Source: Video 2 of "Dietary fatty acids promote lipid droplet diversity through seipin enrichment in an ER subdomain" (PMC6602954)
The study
The authors ask where SEIP-1, the C. elegans version of the ER membrane protein seipin, is located relative to lipid droplets (fat storage organelles), and what controls this, in worm intestine and in cultured mammalian cells.

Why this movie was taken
It tests the role of COPII, the machinery for transport out of the ER. Live COS7 cells stably express SEIP-1::Venus (green) and, when doxycycline is added, SAR1a(H79G)::mRuby, a GTP-locked dominant-negative protein used to block COPII transport. The cells are loaded with oleic acid, which promotes lipid droplet growth. The colours are not stated for the movie; from the matching still figure, magenta should be the lipid droplet dye FAS and blue the SAR1a(H79G)::mRuby. One panel; 60 frames; the printed clock runs from 0 to 9 h 50 min, so about 10 min per frame. Scale bar 10 µm. The exact order and times of oleic acid and doxycycline addition are not given for the movie.

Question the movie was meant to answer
Where is SEIP-1::Venus over time, relative to lipid droplets, in oleic acid-loaded cells with SAR1a(H79G) induced?

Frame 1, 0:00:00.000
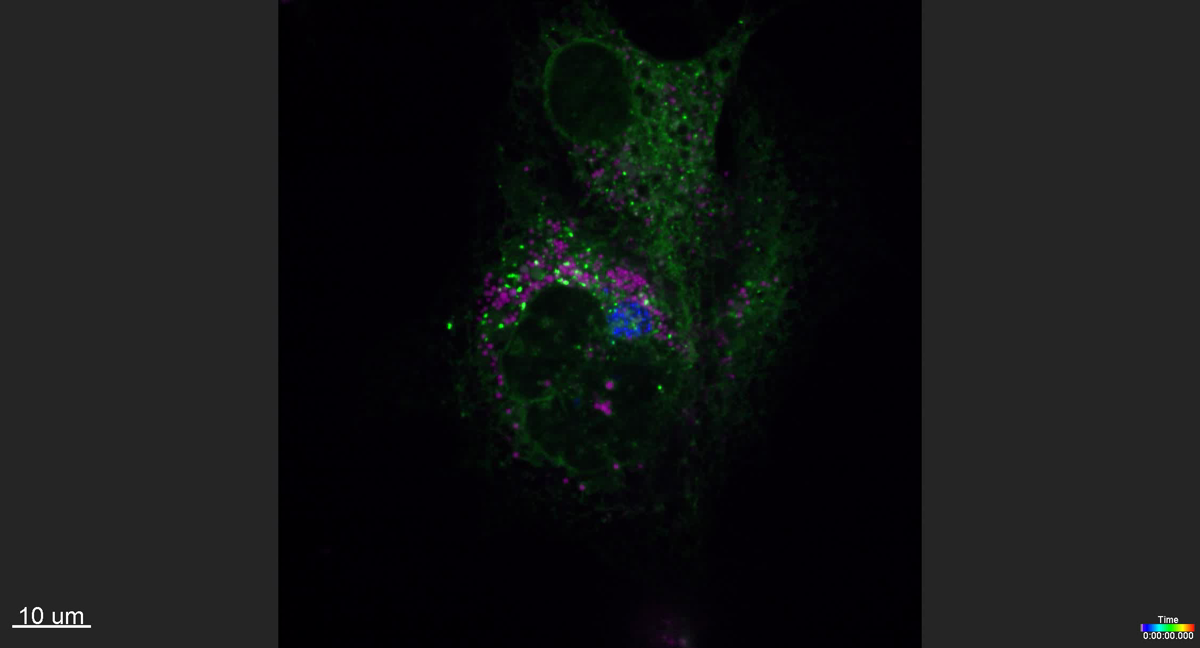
These COS7 cells store fatty acid as triacylglycerol, made between the leaflets of the ER membrane and budded into lipid droplets. Seipin is an ER membrane protein; in other cells its oligomers sit at ER-droplet contacts and help droplets form and grow. Separately, the GTPase SAR1 builds COPII coats at ER exit sites and must hydrolyse GTP for the coat to cycle. SAR1a(H79G) cannot, so it should stall export, and the movie asks whether SEIP-1::Venus can still be placed around droplets when oleic acid drives their growth.

At the clock's start, the upper cell holds SEIP-1 in the ER, outlining the nuclear envelope and a cytoplasmic meshwork with small puncta, and shows no detectable SAR1a(H79G). The lower cell already expresses the mutant, concentrated in one compact, mottled cluster beside the nucleus, perhaps gathered ER exit-site membranes. Its many small FAS-labelled droplets crowd around the nucleus. There SEIP-1 forms bright foci among the droplets, some touching them, while its ER signal is fainter; I see no clear SEIP-1 rings enclosing droplets. The foci could be contact sites or protein aggregates. Because the addition times are unknown, this is not necessarily an unperturbed baseline, and the two cells may also differ in SEIP-1 expression or focal height.

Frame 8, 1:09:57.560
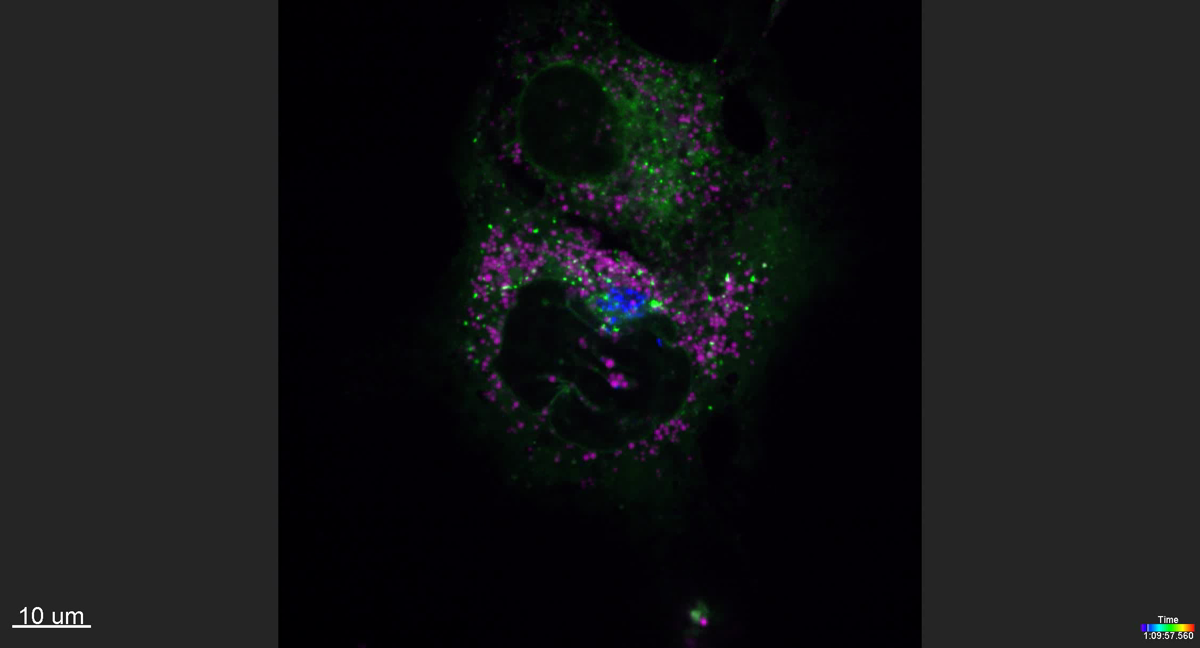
Both cells are storing more neutral lipid, probably because enzymes in the ER are esterifying the oleic acid to triacylglycerol. Over this 70 min, FAS-labelled droplets gradually multiply. In the SAR1a(H79G) cell they thicken the band over the nucleus and fill the cytoplasm along its flank, while the upper cell, still without detectable mutant, gains many scattered droplets. Visible SAR1a(H79G) therefore does not prevent droplet accumulation here, although dye uptake, droplet movement or a shift in focus could add to the apparent increase.

SEIP-1 does not follow the droplets in proportion. In the mutant cell it remains in discrete foci, some touching droplets, with a faint signal in the nuclear envelope, and most droplets have no clear SEIP-1 ring. This would fit a block in moving SEIP-1 to droplet surroundings, but the upper cell shows no clear rings either, so it may simply be early. SAR1a(H79G) stays clustered in the nuclear cleft, with SEIP-1 foci at its edge.

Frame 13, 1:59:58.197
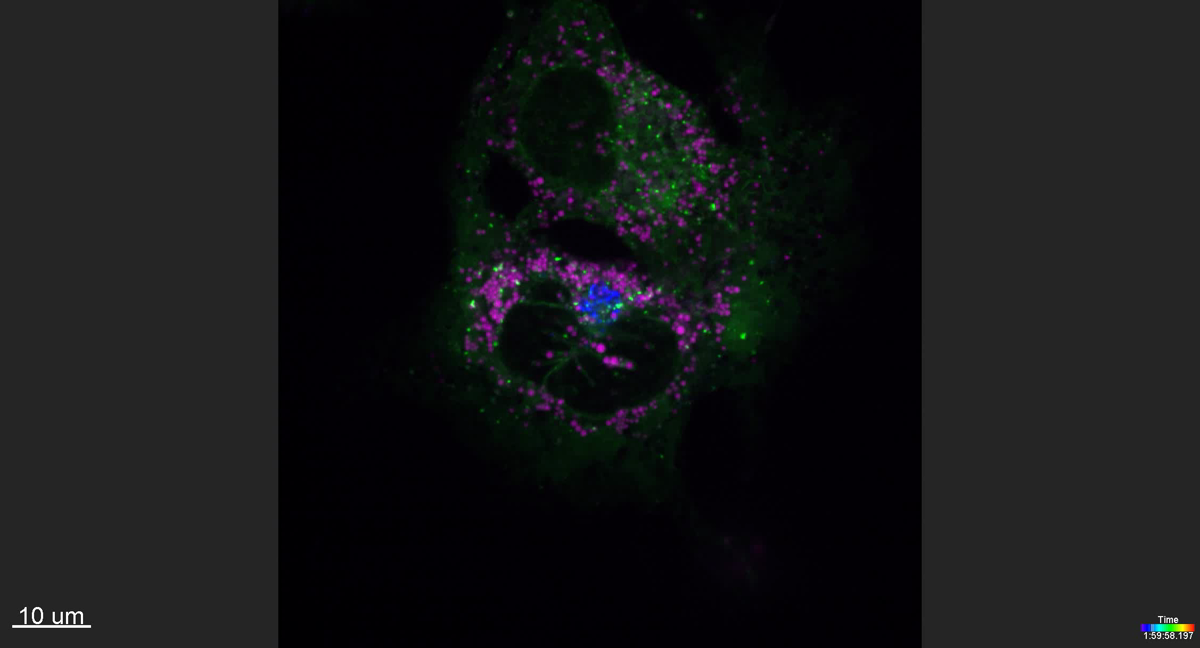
Lipid storage now separates the two cells. In the upper cell the number of FAS-labelled droplets hardly changes over these 50 min, but the typical droplet becomes about a third brighter, with no measurable widening, so existing droplets are probably filling. In the SAR1a(H79G) cell, droplet number and brightness level off and the collar around the nucleus persists. Continued triacylglycerol supply or transfer between droplets could fill the upper cell's store; focus may contribute.

SEIP-1 still does not visibly encircle this store. In the mutant cell it stays in foci among the droplets and around the SAR1a(H79G) cluster, and in faint nuclear-envelope folds converging on that cluster. Larger droplets persist within the nuclear outline near these folds, so they may sit in cytoplasmic invaginations. The upper cell also has a short row of small droplets within its nuclear outline, so this is not peculiar to the high expresser. Near the upper cell's outer margins, two bright SEIP-1 foci, about 0.9 µm across and with only weak FAS, appear by 1 h 40 min to 1 h 50 min; they may be sites where enclosure begins.

A gap gradually widens between the cells, probably as their margins retract, and a second, rounder dark space opens beside the upper cell's nucleus, reaching about 26 µm² by 2 h. The mutant cell's nucleus becomes more compact in this plane.

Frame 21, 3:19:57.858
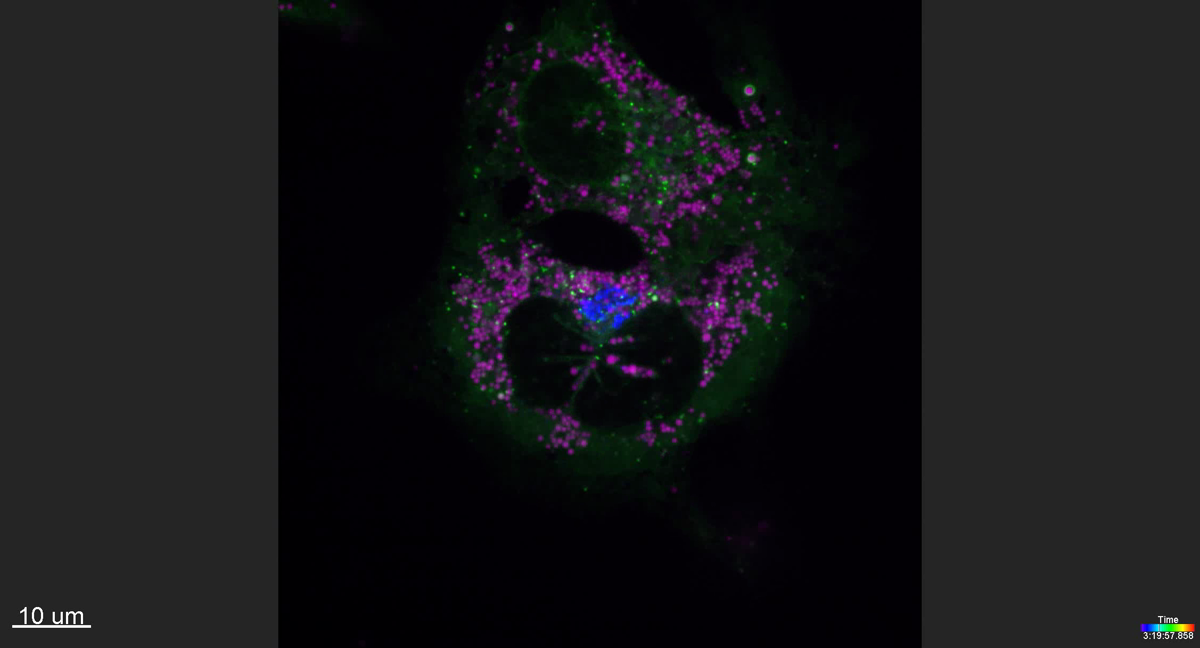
SEIP-1 now encloses a few droplets, the first clear rings in this movie, all in cytoplasm without detectable SAR1a(H79G). Three lie at the upper cell's outer margins, one of them perhaps in a thin neighbouring cell. The two earliest begin as bright SEIP-1 foci with weak FAS and open into hollow rings as their FAS cores brighten: the upper one on the side with the thin neighbour is hollow by about 2 h 40 min and reaches 1.6 µm across, and the one on the opposite margin is hollow by 3 h 20 min. A third, below the first, opens only at 3 h 20 min. SEIP-1 may therefore gather in ER at these sites before most of the lipid arrives, although the foci also move through focus and small rings are not resolved. Most droplets there still lack visible rings.

The mutant cell resumes storing lipid, its droplets spreading from the collar into dense clusters on both nuclear flanks, so accumulation outpaces any visible SEIP-1 enclosure. Its SEIP-1 stays in small foci and nuclear folds. This contrast fits a COPII requirement, but a handful of rings cannot establish it.

SAR1a(H79G) remains in the nuclear cleft, its cluster fluctuating but ending somewhat broader. The nucleus broadens into two lobes around it, so the earlier compaction was not lasting. The round dark space beside the upper cell's nucleus shrinks from about 2 h 50 min, so it can lose volume or be crowded out.

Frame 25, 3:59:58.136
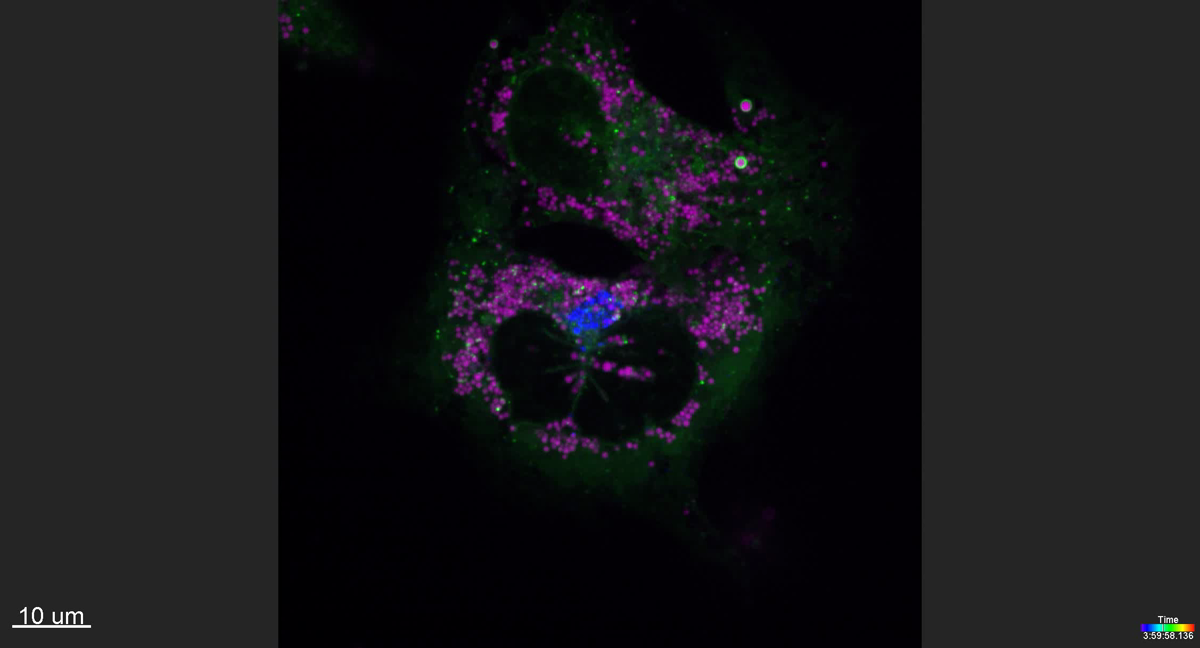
SEIP-1 is strengthening its enclosure mainly on one droplet rather than spreading to many new ones. Over these 40 min, the lower of the two ringed droplets beside the thin neighbour almost doubles the SEIP-1 signal in its rim and becomes a complete ring. The upper one and the small one on the opposite margin keep complete rims without brightening. All three enlarge by roughly 0.1 µm, and the upper one's FAS core brightens, so droplets can grow with or without visible SEIP-1 gain. Seipin spans its membrane twice, so it is unlikely to lie in a droplet's single phospholipid layer; an ER sheet wrapped around the droplet is more probable, though this resolution cannot show it. Whether enclosure promotes growth, or large droplets attract SEIP-1, remains open.

The SAR1a(H79G) cell packs in more droplets on both nuclear flanks, yet still shows no comparable ring, only foci. Its mutant cluster becomes rounder, with a few specks extending into the nuclear cleft. A very faint mutant-like signal begins to rise beside the upper cell's nucleus.

The round space beside the upper cell's nucleus is almost closed by 3 h 50 min. The larger one between the nuclei begins to widen towards that site near the end, so the two could have joined or simply been reshaped.

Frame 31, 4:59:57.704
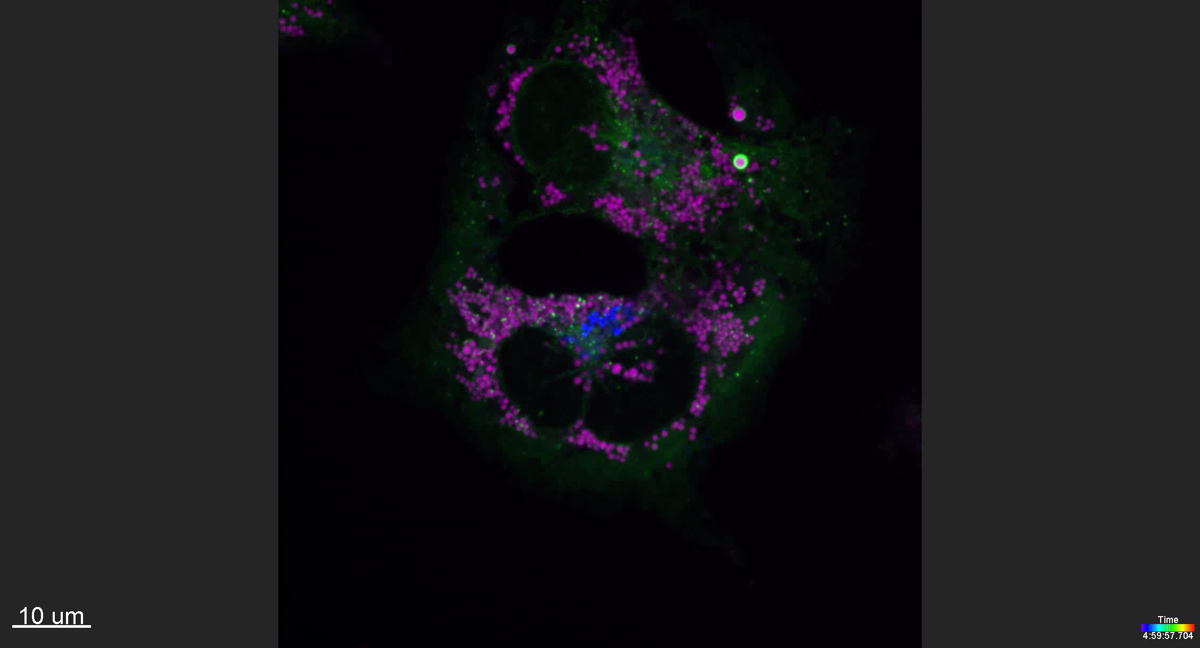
SEIP-1 enclosure persists on all three marginal droplets rather than spreading. On the lower one beside the thin neighbour, the SEIP-1 rim brightens further over the hour and nears display saturation, suggesting continued recruitment. The upper one keeps a thin, complete rim that dims only about as much as SEIP-1 across the field, so its weaker look comes mostly from bleaching or general loss and from its bright FAS core. Both enlarge to about 2.0 µm, so growth does not track the amount of visible SEIP-1.

The SAR1a(H79G) cell still holds only foci among its packed droplets, with no comparable ring. Its mutant cluster loosens and flattens, while diffuse SEIP-1 strengthens in the adjoining nuclear cleft, perhaps ER crowded there. A mutant-like haze beside the upper cell's nucleus becomes clearer while SEIP-1 there stays level, and it is present where FAS is low; that cell is probably beginning low expression, so it is not a mutant-free control.

The dark space between the nuclei roughly doubles in area between 4 h 10 min and 4 h 50 min, pressing the mutant cell's droplets into a straight band. Its smooth, faintly SEIP-1-lined edge makes a swelling vacuole possible, so my earlier margin-retraction explanation is uncertain.

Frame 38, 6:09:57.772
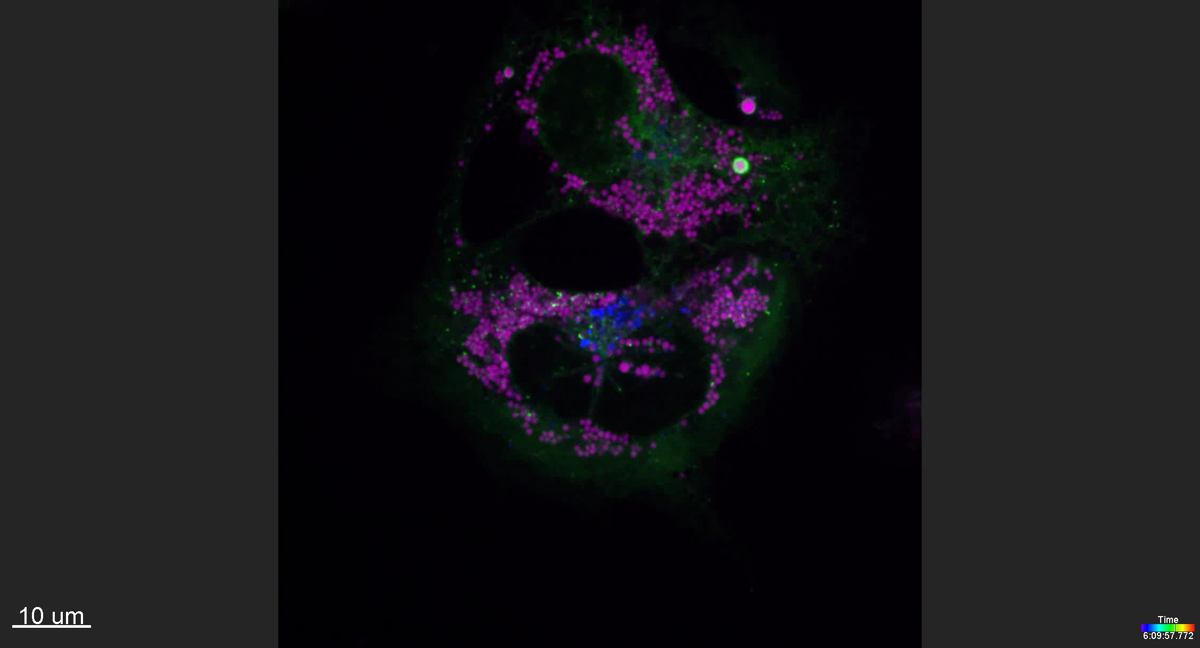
The upper cell is probably reinflating a fluid-filled compartment. The dark space beside its nucleus, nearly closed earlier, reopens by about 5 h 10-20 min at 22 µm² and reaches roughly 100 µm² by 5 h 50 min. A thin cytoplasmic strip with SEIP-1 and a few droplets still bounds its outer side, favouring a vacuole over the margin retraction I first proposed, although a gap between cells remains possible. The space between the nuclei stops growing and shrinks slightly after 5 h 50 min, so swelling is not uniform. Swollen endolysosomes or dilated ER could do this; lipid or secretory stress is only a guess.

The same cell's droplets gather into a dense raft below its nucleus. The SAR1a(H79G) signal there becomes clearer, supporting low expression.

SEIP-1 around the lower marginal droplet peaks near 5 h 10 min and then declines slightly, while more SEIP-1 signal appears over its core, perhaps because the droplet moves relative to the focal plane. The upper droplet grows to about 2.3 µm within a thin, complete rim, and the small one opposite also stays enclosed. The high-expressing cell still shows SEIP-1 foci without comparable rings, around the persistent SAR1a(H79G) cluster and among packed droplets. Small mutant-bearing specks now also lie well away from that cluster.

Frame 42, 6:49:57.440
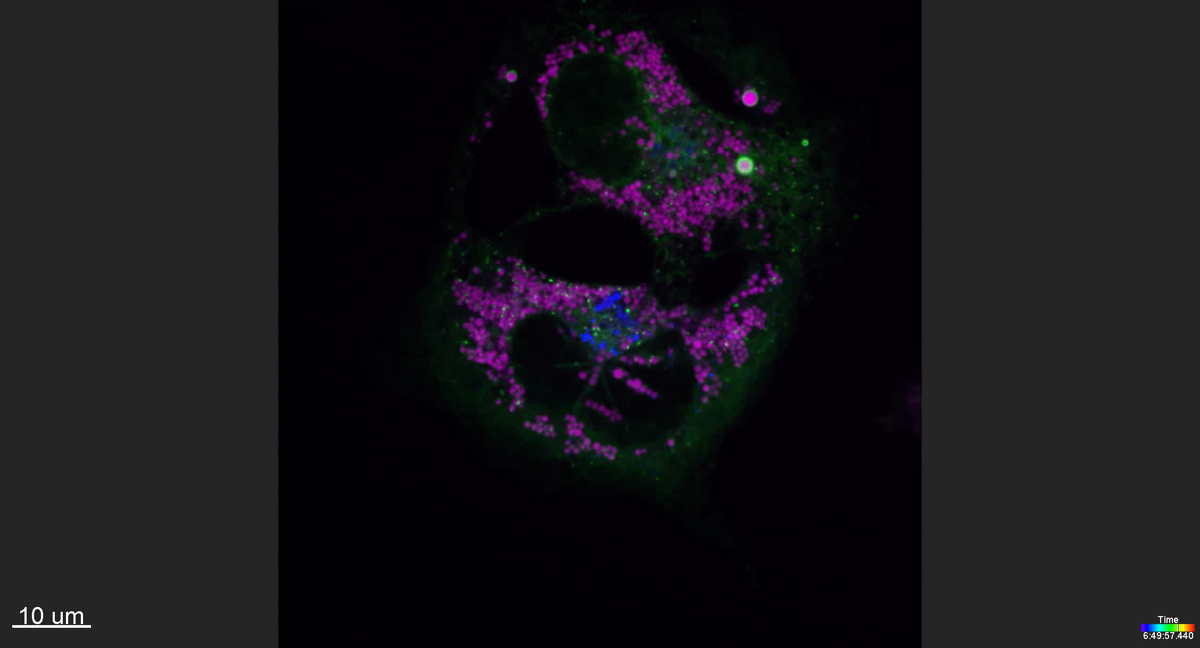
The SAR1a(H79G) cell is rearranging its membranes around a stable lipid store, while SEIP-1 remains in foci with no clear ring around any of its packed droplets. From about 6 h 30 min its mutant cluster resolves into thick patches and a short bar, with diffuse SEIP-1 and foci between them; stalled exit-site membranes may be coalescing. Droplets within the nuclear outline line up in rows beside SEIP-1-marked folds, and another row appears near the far nuclear edge. This strengthens the case for cytoplasmic invaginations, though focus may have revealed that row.

In the upper cell a new SEIP-1-bright body, about 0.6 µm across and with little FAS, appears at the periphery by 6 h 30 min and moves inward as its FAS rises slightly. It resembles the foci from which earlier rings opened, though an ER whorl is possible. The lower marginal droplet keeps its rim. The upper droplet and the small one opposite show brighter, sharper rims than at 6 h 10 min, while peripheral SEIP-1 looks more punctate.

A further dark cavity opens between the cells near 6 h 30 min and reaches about 25 µm², its neighbouring droplets lining its edge. Vacuolation is plausible, but a widening intercellular gap remains possible. The older space between the nuclei has not regained its earlier size.

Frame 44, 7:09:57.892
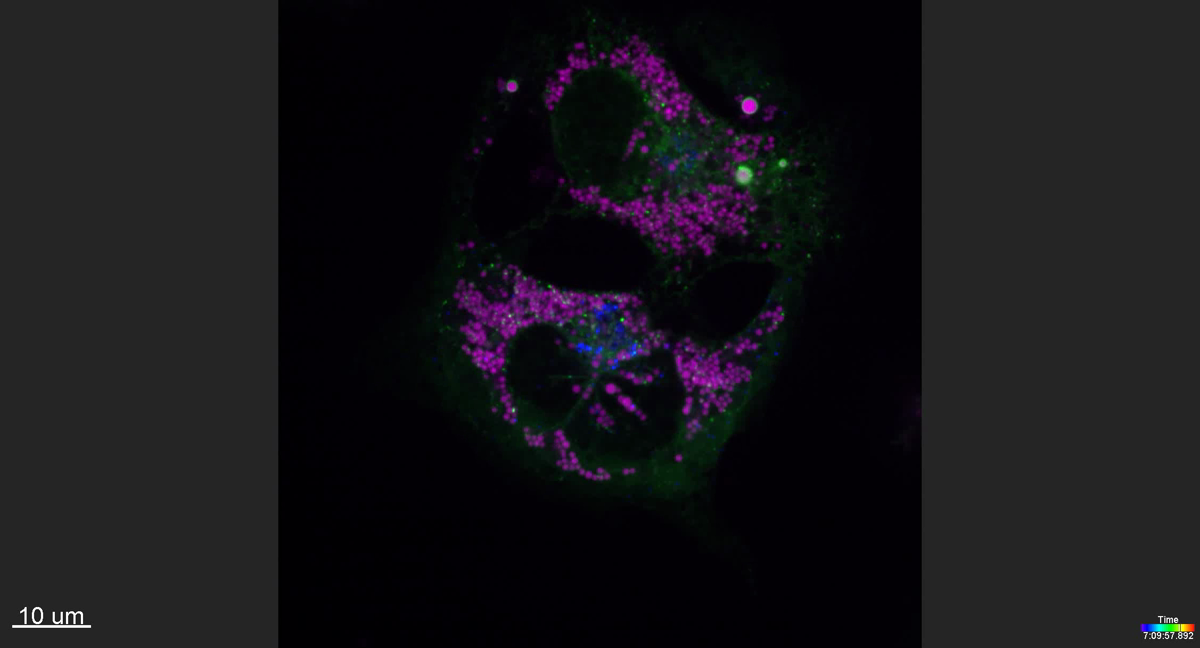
The dark compartment between the cells keeps expanding, and it is now more likely to be a vacuole. Over these 20 min it more than doubles in area to a smooth oval of about 60 µm², and a thin strip of cytoplasm carrying SEIP-1 and mutant-like specks closes its outer side. Neighbouring droplets are displaced, not visibly consumed.

In the high-expressing cell, SEIP-1 still makes no clear rings among the packed droplets. The SAR1a(H79G) bar breaks into smaller patches, so the coalescence I suggested was not lasting, and more specks lie far from the cluster than 20 min ago. The SEIP-1-marked fold from the nuclear cleft still reaches almost to the opposite envelope, as it has for hours, which fits a deeply divided nucleus or possibly two appressed nuclei.

In the low expresser, SEIP-1 still encloses the marginal droplets, although the lower rim dims and looks less even. The tiny SEIP-1-bright body moves inward toward that droplet and widens to almost 1.3 µm while its FAS more than doubles. This favours a filling droplet over an ER whorl, although focus also changes. The two bodies remain separate, with no evidence of fusion.

